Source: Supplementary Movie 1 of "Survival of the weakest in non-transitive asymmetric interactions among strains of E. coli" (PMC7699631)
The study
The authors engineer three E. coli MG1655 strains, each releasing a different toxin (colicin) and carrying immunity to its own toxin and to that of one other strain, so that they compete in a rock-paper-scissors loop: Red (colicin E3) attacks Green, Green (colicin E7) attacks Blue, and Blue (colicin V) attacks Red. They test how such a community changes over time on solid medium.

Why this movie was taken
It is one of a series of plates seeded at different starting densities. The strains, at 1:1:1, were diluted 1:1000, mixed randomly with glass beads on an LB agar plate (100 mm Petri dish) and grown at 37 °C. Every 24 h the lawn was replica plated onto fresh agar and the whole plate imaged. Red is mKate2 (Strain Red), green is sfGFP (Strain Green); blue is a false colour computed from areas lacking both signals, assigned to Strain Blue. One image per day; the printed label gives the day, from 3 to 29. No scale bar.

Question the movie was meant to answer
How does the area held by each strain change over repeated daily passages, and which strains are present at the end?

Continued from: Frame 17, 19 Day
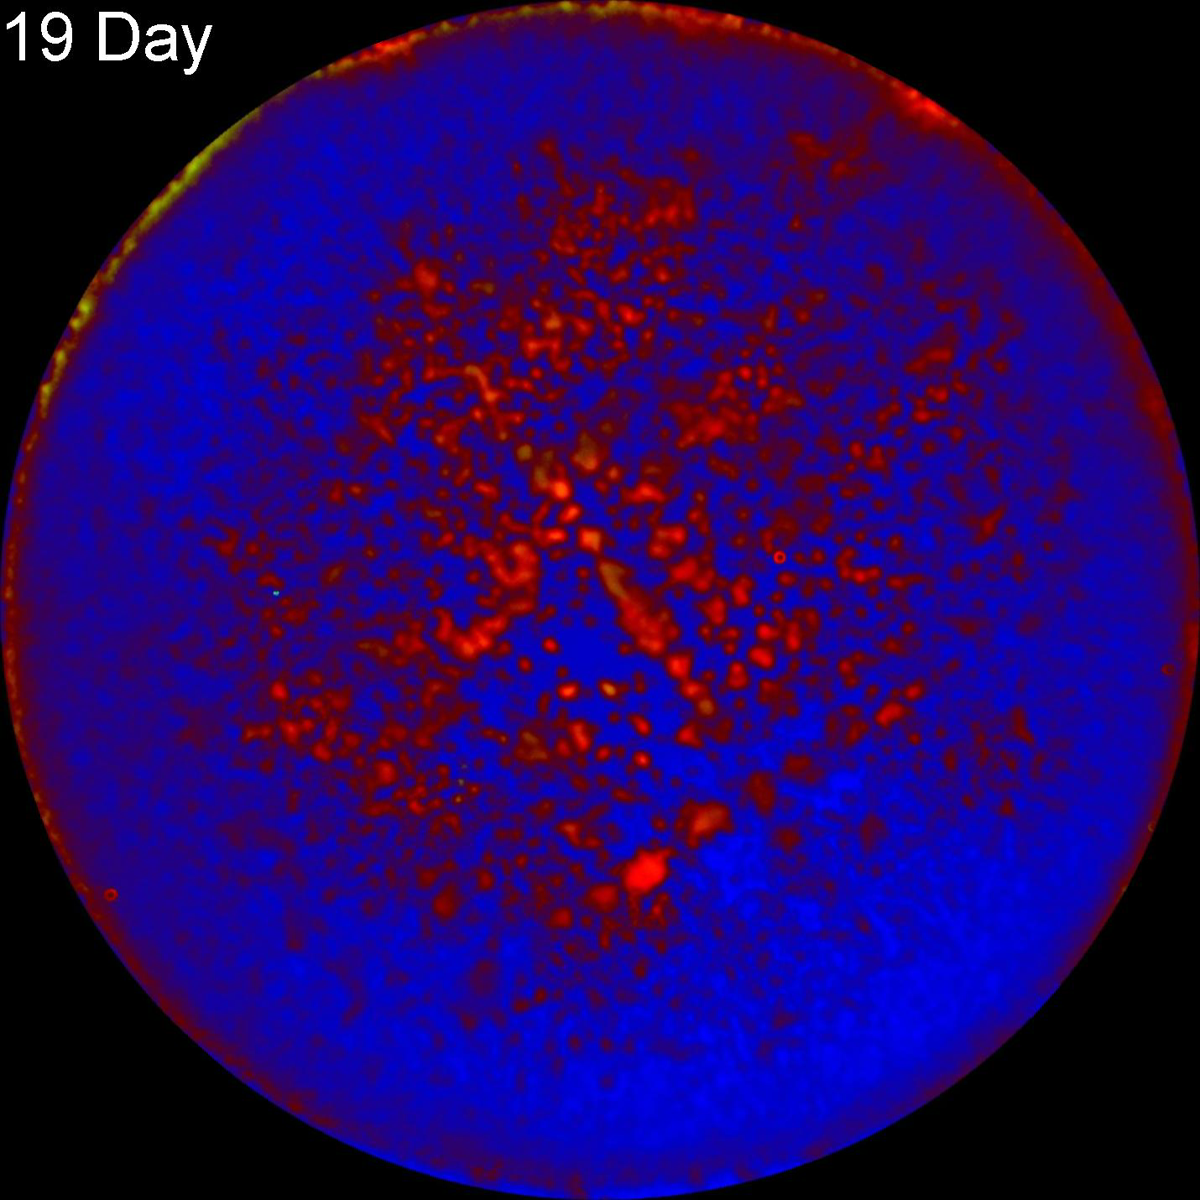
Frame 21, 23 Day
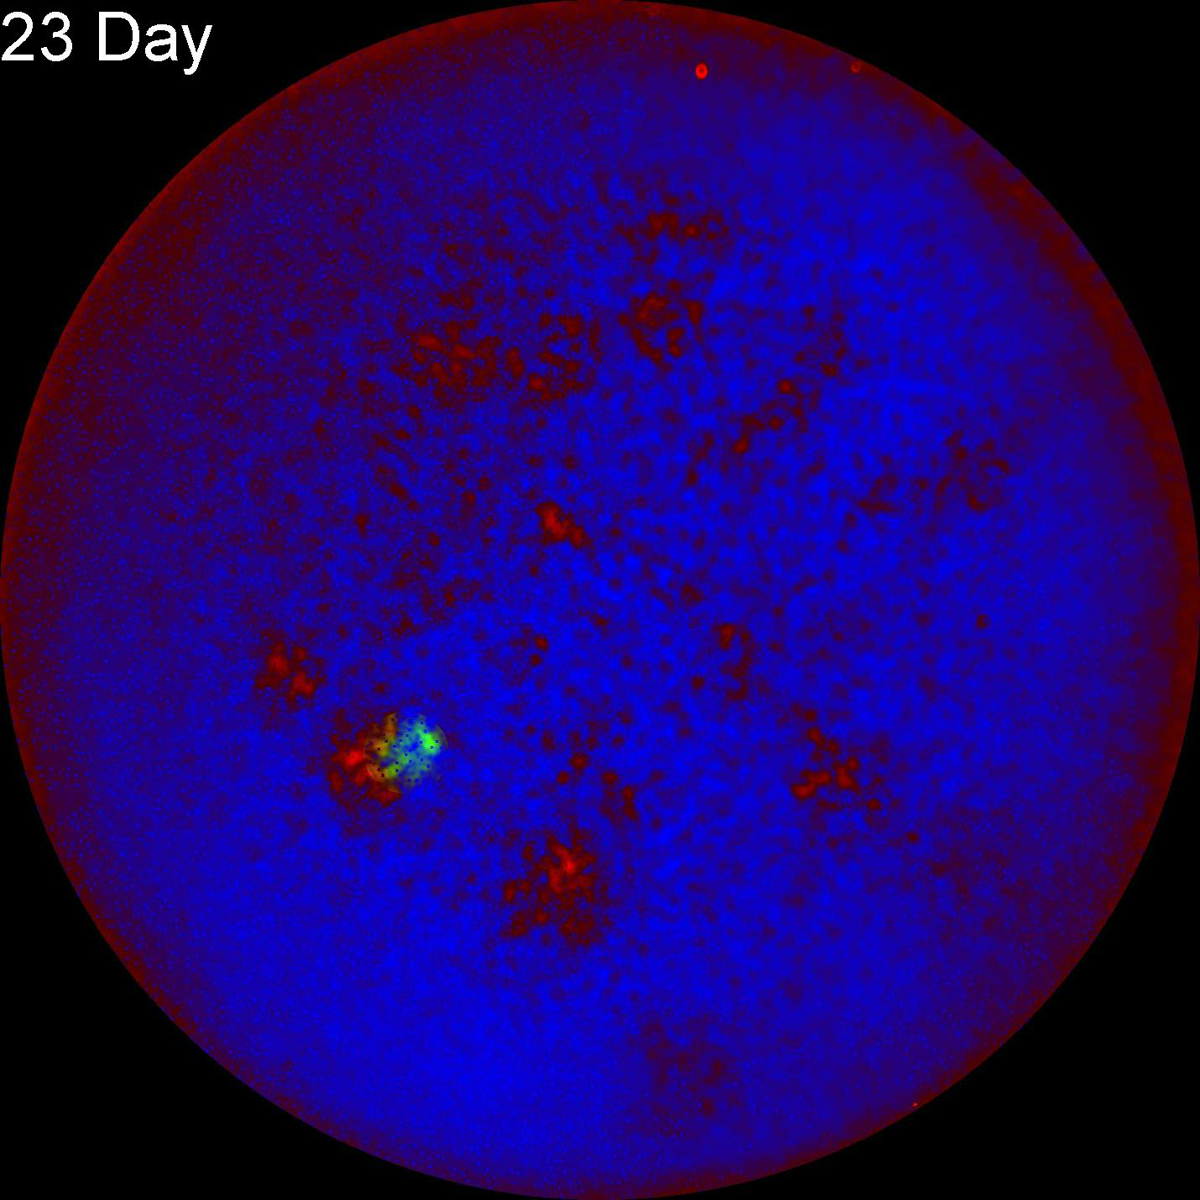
Strain Green has re-emerged, so Blue again faces its killer just as Red approaches elimination. A small sfGFP patch appears at day 20 beside a surviving Red cluster. It keeps that place beside Red through four plates and at least doubles in area by day 23, which points to living cells rather than the transient signals seen earlier. Allowing for the plate's changing orientation, the patch sits within about 2 mm of a Green island last visible at day 11, on ground that also carried weak sfGFP points at days 16 and 19. Green was therefore most likely living on in place below easy detection; accidental carry-over would have to have landed on that same spot. Colicin E7 is probably killing adjacent Blue and opening ground for Green. Red also touches this patch, and the mixed signal there could be overlap, so colicin E3 may limit Green on that side.

Elsewhere Blue keeps winning. Red's interior share falls from about a fifth to a twentieth, its many spots shrink to a few recurring clusters, and its thick rim patches are gone. The clusters' return in the same places suggests viable cells, but their failure to expand argues against a colicin V-resistant clone taking over.

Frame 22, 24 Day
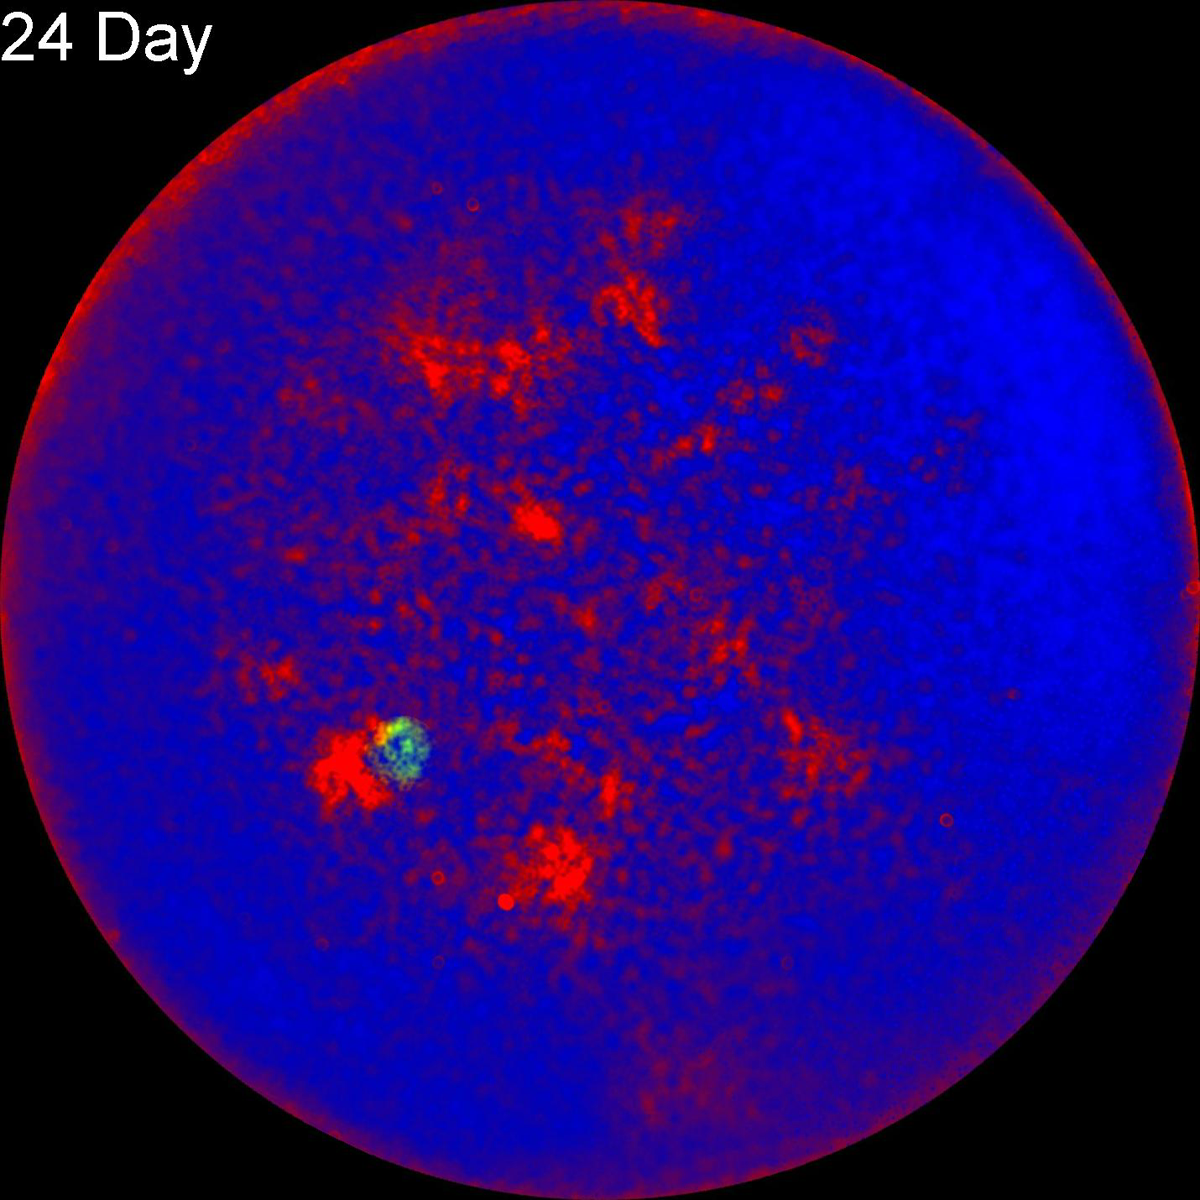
Strain Red is holding its interior refuges rather than clearly rebounding, while Strain Green's recovery pauses. The mKate2 signal strengthens almost everywhere at once, including the rim, as altered scaling would produce. The main clusters sit in nearly the same places as at day 23, so viable Red cells are probably being carried over at each transfer. Dim Red specks at day 23 now show as a fine mosaic through the centre, so my day 23 note probably undercounted Red. Toward Blue's territory on one flank, a Red cluster fades despite the stronger display, consistent with continuing colicin V killing there.

Green's patch persists, but is no larger and looks dimmer, with patchy sfGFP around a weaker middle. Its sharp circular outline looks like image processing, so the small drop in size is not good evidence of retreat. Dense Red abuts it and the two signals overlap at the border, where colicin E3 could be restraining Green while colicin E7 opens ground on the Blue side. One day cannot separate that from uneven transfer.

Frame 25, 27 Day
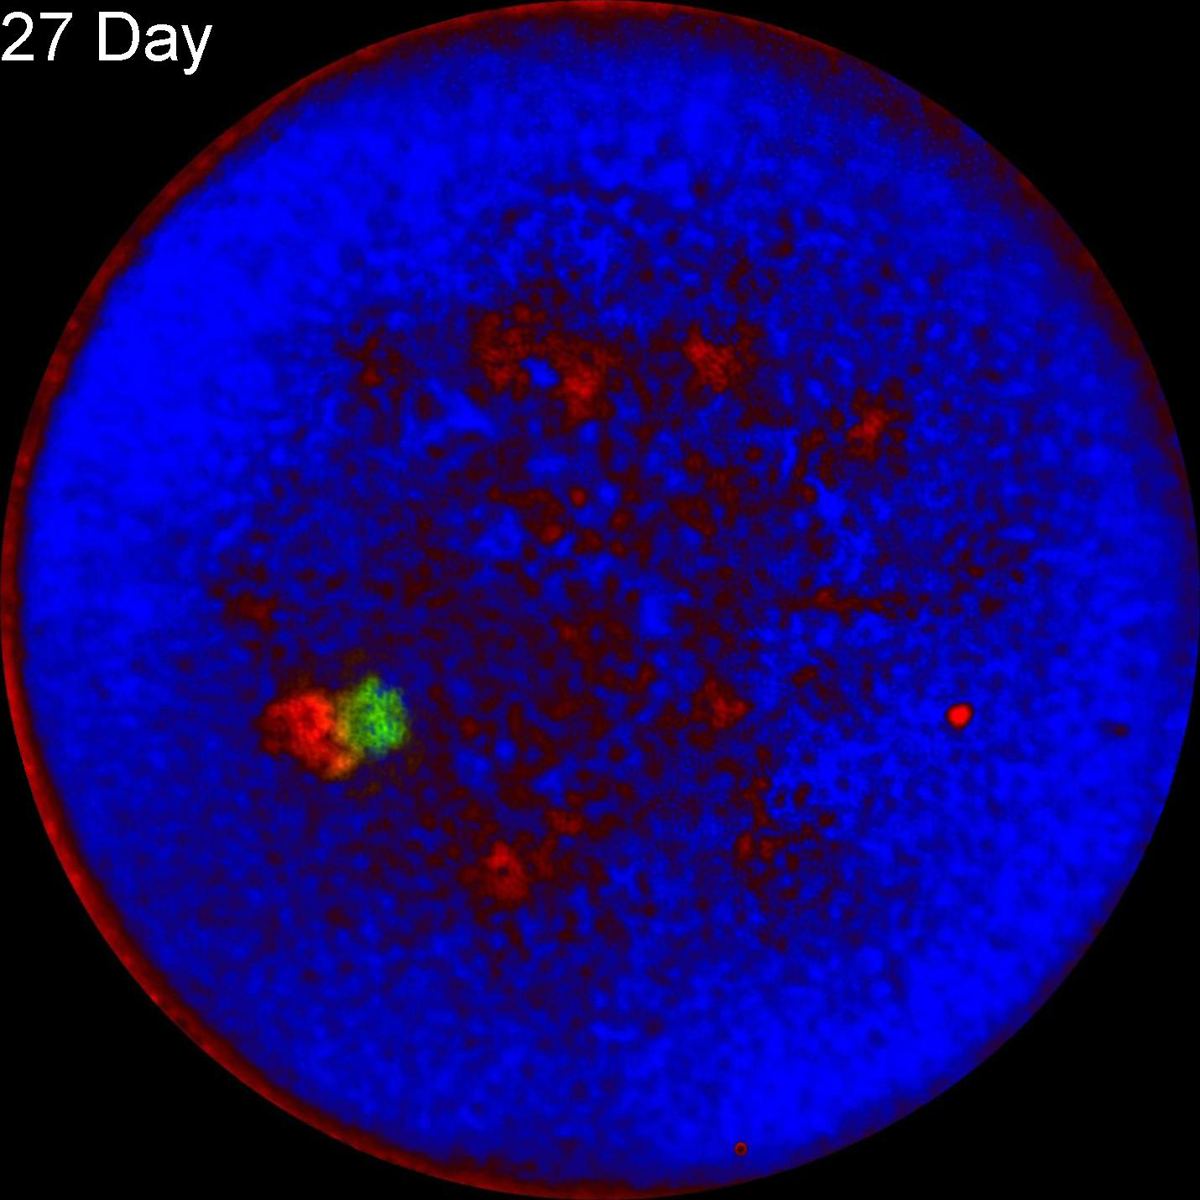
Strain Green's recovery resumes, and Green and Red now persist as a joined pair inside Blue territory. Green's sfGFP patch loses the weak middle seen at day 24, becomes fuller and grows by roughly 1.8-fold by day 27, although the display that day also reveals weaker signal. The pause was therefore probably uneven transfer or image processing. Colicin E7 is probably opening Blue's ground on Green's outer side. The zone of mixed mKate2 and sfGFP on the other side could mean that Red and Green intermix there, with colicin E3 favouring Red, but signal overlap could also produce it. The pair's small shift matches a movement of the whole plate, so it is not evidence of a chase.

Red's adjoining cluster stays dense while the bright central cluster dwindles to specks and others thin. Green may be sheltering Red by killing the Blue beside it, though this cluster was already among the largest. Blue still holds most of the plate, but its stronger look and the darker mosaic partly reflect scaling.

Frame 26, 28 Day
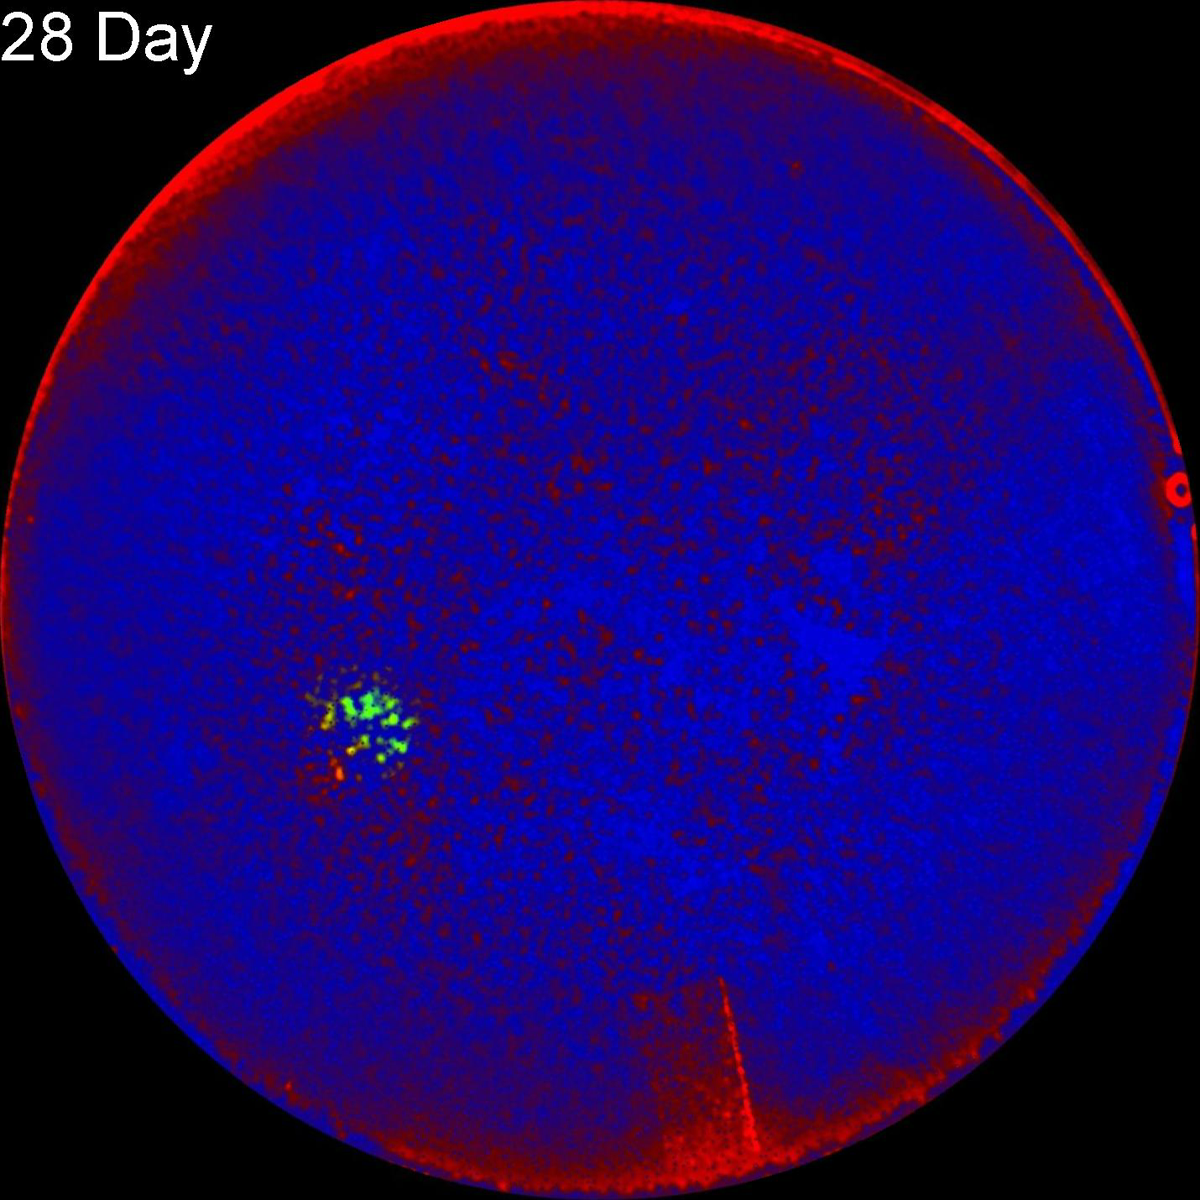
Strain Red is barely visible in its interior refuges on this plate, but a clear loss is not shown, while Strain Green survives as scattered colonies on the same ground. The day 28 view is a mirror image of the lawn: only after flipping it does the faint mKate2 pattern line up with day 27, and much of that pattern is still there. Only a few mKate2 specks mark the outer side of Green, where the dense cluster stood. The whole lawn also has a finer, more even grain than before, which would blur broad clusters into their surroundings. Sparse replica transfer could produce this, with colicin V from surrounding Blue killing some of the few Red founders, but so could a change in how the plate was imaged. The frame therefore does not decide whether Green shelters Red.

Green's solid patch has broken into bright separate sfGFP spots, as if few cells were transferred and each founded a colony. Its footprint is kept but not clearly enlarged, and colicin E7 may help these colonies hold out within Blue. A few mixed-signal spots suggest Red remains nearby.

The brighter rim and straight-edged wedge look like agar or edge background, not Red's return.

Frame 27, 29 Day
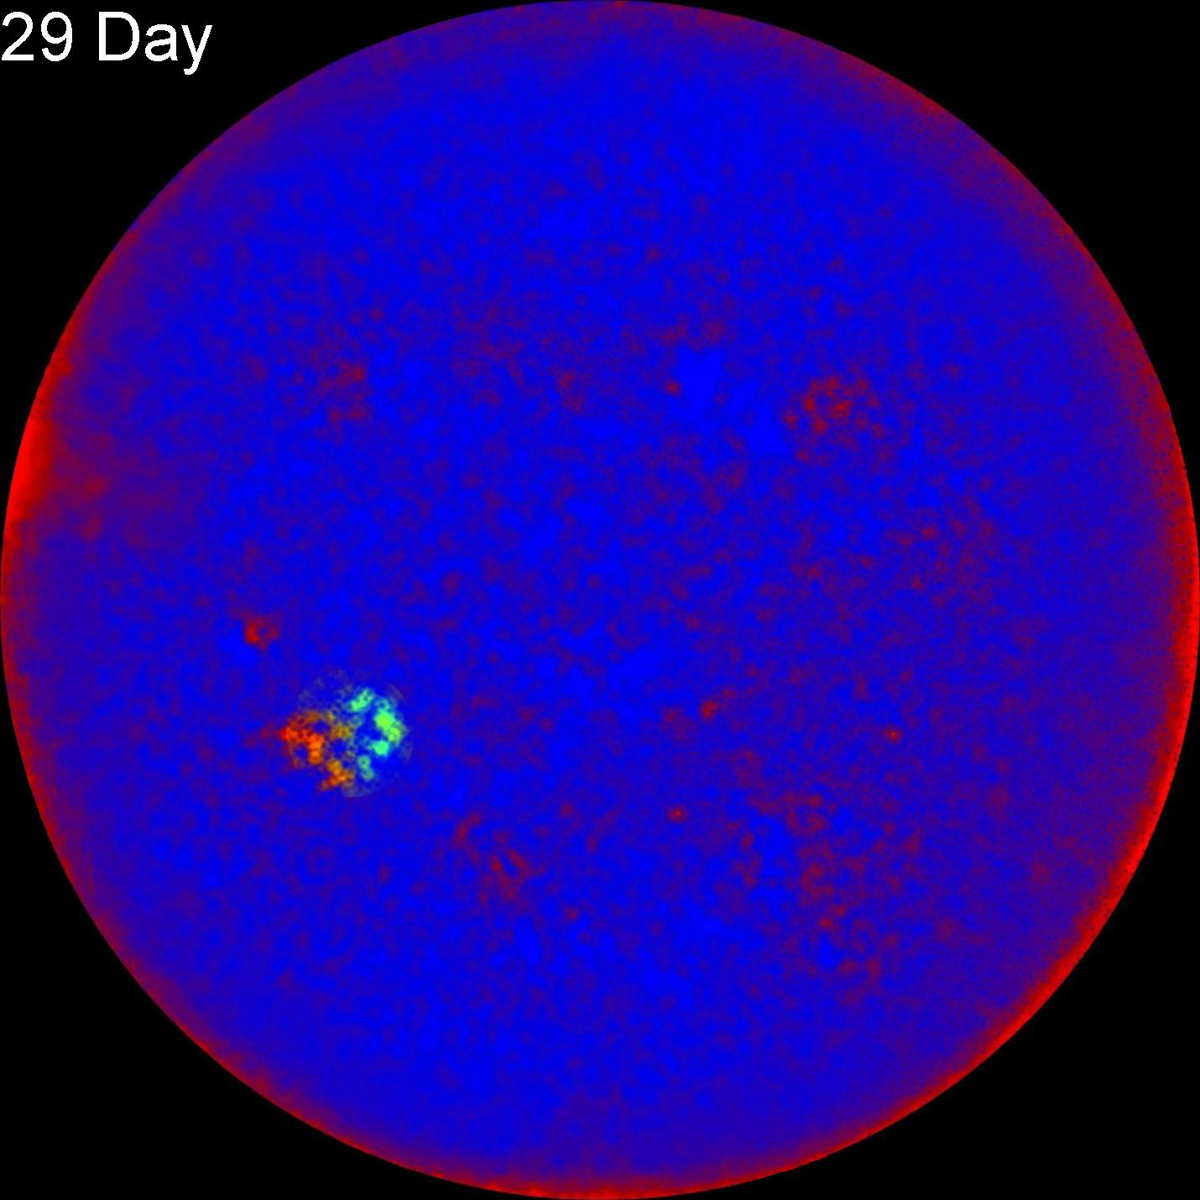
Strain Blue ends the series holding nearly the whole plate, but neither rival is extinct. Red's dense mKate2 cluster beside Green is distinct again, with a small one nearby and a few faint clusters elsewhere, in the same arrangement on the lawn as at day 27. Red therefore probably survived the day 28 transfer; whether it regrew from sparse founders or was simply poorly seen that day is uncertain.

Green's brightest sfGFP colonies lie on the inner side of the pair and Red on the outer side, the same order as since day 20, so this is a lasting border rather than a new retreat by Green. Colicin E3 may hold Green there, as colicin E7 keeps Blue out along Green's free side. That leaves the sheltering idea open without proving it. The patch's faint round outline looks like image processing: sfGFP stops abruptly at it, even across single Red colonies, so the mixed look of Red inside it is not good evidence that Green is growing among Red.

Across 26 days, the order of losses explains the outcome: Red nearly eliminated Green first, removing Blue's killer, and Blue then overran Red. Local chasing therefore left remnants but did not keep the three strains balanced.

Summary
Three E. coli strains kill in a cycle through diffusible colicins, so combat concentrates where a patch meets its victim, while daily replica plating renews nutrients and roughly preserves the map. At day 3 the strains are finely mixed, with Red already the largest and bigger Red and Green sectors at the rim. By day 6 Red has reduced Green to islands, probably through colicin E3, and by day 10 only remnants remain. Blue, freed from its main killer, spreads from threads into a network, holds about half the interior by day 11 and most of it by day 14, as expected of colicin V. By day 19 Red survives mainly as separate clusters and a thin rim. Green reappears at day 20 as one small patch beside Red, on the ground of a Green island last clear at day 11. The pair persists to day 29 inside nearly continuous Blue territory. The killing is inferred from territory changes, because no toxin or cell death is imaged.

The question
The movie answers this partly: the order of territories is clear, but exact areas are not. Red expands first as Green collapses (days 3–10), then Blue replaces Red (days 10–29). Days 3, 13, 19 and 29 show this best. At day 29 Blue holds nearly the whole plate, Green remains as a small group of sfGFP colonies, and Red as adjoining and scattered mKate2 clusters. Blue therefore dominates, but has not visibly eliminated both rivals. Blue is inferred from missing signal, scaling and plate orientation vary daily, day 28 is mirrored, and rim signal may be background. The paper's plate seeded ten times more sparsely (Supplementary Movie 2) runs in the same order, with Green lasting to about day 20, then no Green return, and Blue nearly everywhere by day 29 with Red remnants. The order is therefore repeated, but Green's recovery is not, and two plates at different densities are not replicates.

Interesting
1. The eventual winner kills slowly. Red overran most of Green in about a week, whereas Blue needed about two weeks to isolate Red. The authors' model values, derived from liquid kill curves, rank the attacks the same way: death probability 0.417 for Green, 0.28 for Blue and 0.1 for Red. Their simulation with these values (Supplementary Movie 3) also loses Green first and ends mostly Blue. Unequal toxin strength may therefore favour the weakest attacker, because its own killer is removed early. I am fairly confident in this order, less so that toxin strength alone causes it, since growth rates or geometry could contribute. Competitions with matched toxin output would test it.

2. Green probably never left. With plate rotation allowed for, the day 20 patch lies within about 2 mm of a Green island last clear at day 11, and weak sfGFP points mark that site at days 16 and 19. Local survival below easy detection explains this better than accidental carry-over, with moderate confidence, because the intermediate points are faint. Selective plating of each replica and neutral barcodes would settle it.

3. Red's clusters recur without expanding, the densest beside Green. Green may shelter Red by killing Blue, or tolerant cells may be reseeded. I have low confidence in either. Removing Green, using a colicin E7-null Green, and testing recovered Red against colicin V would separate them.

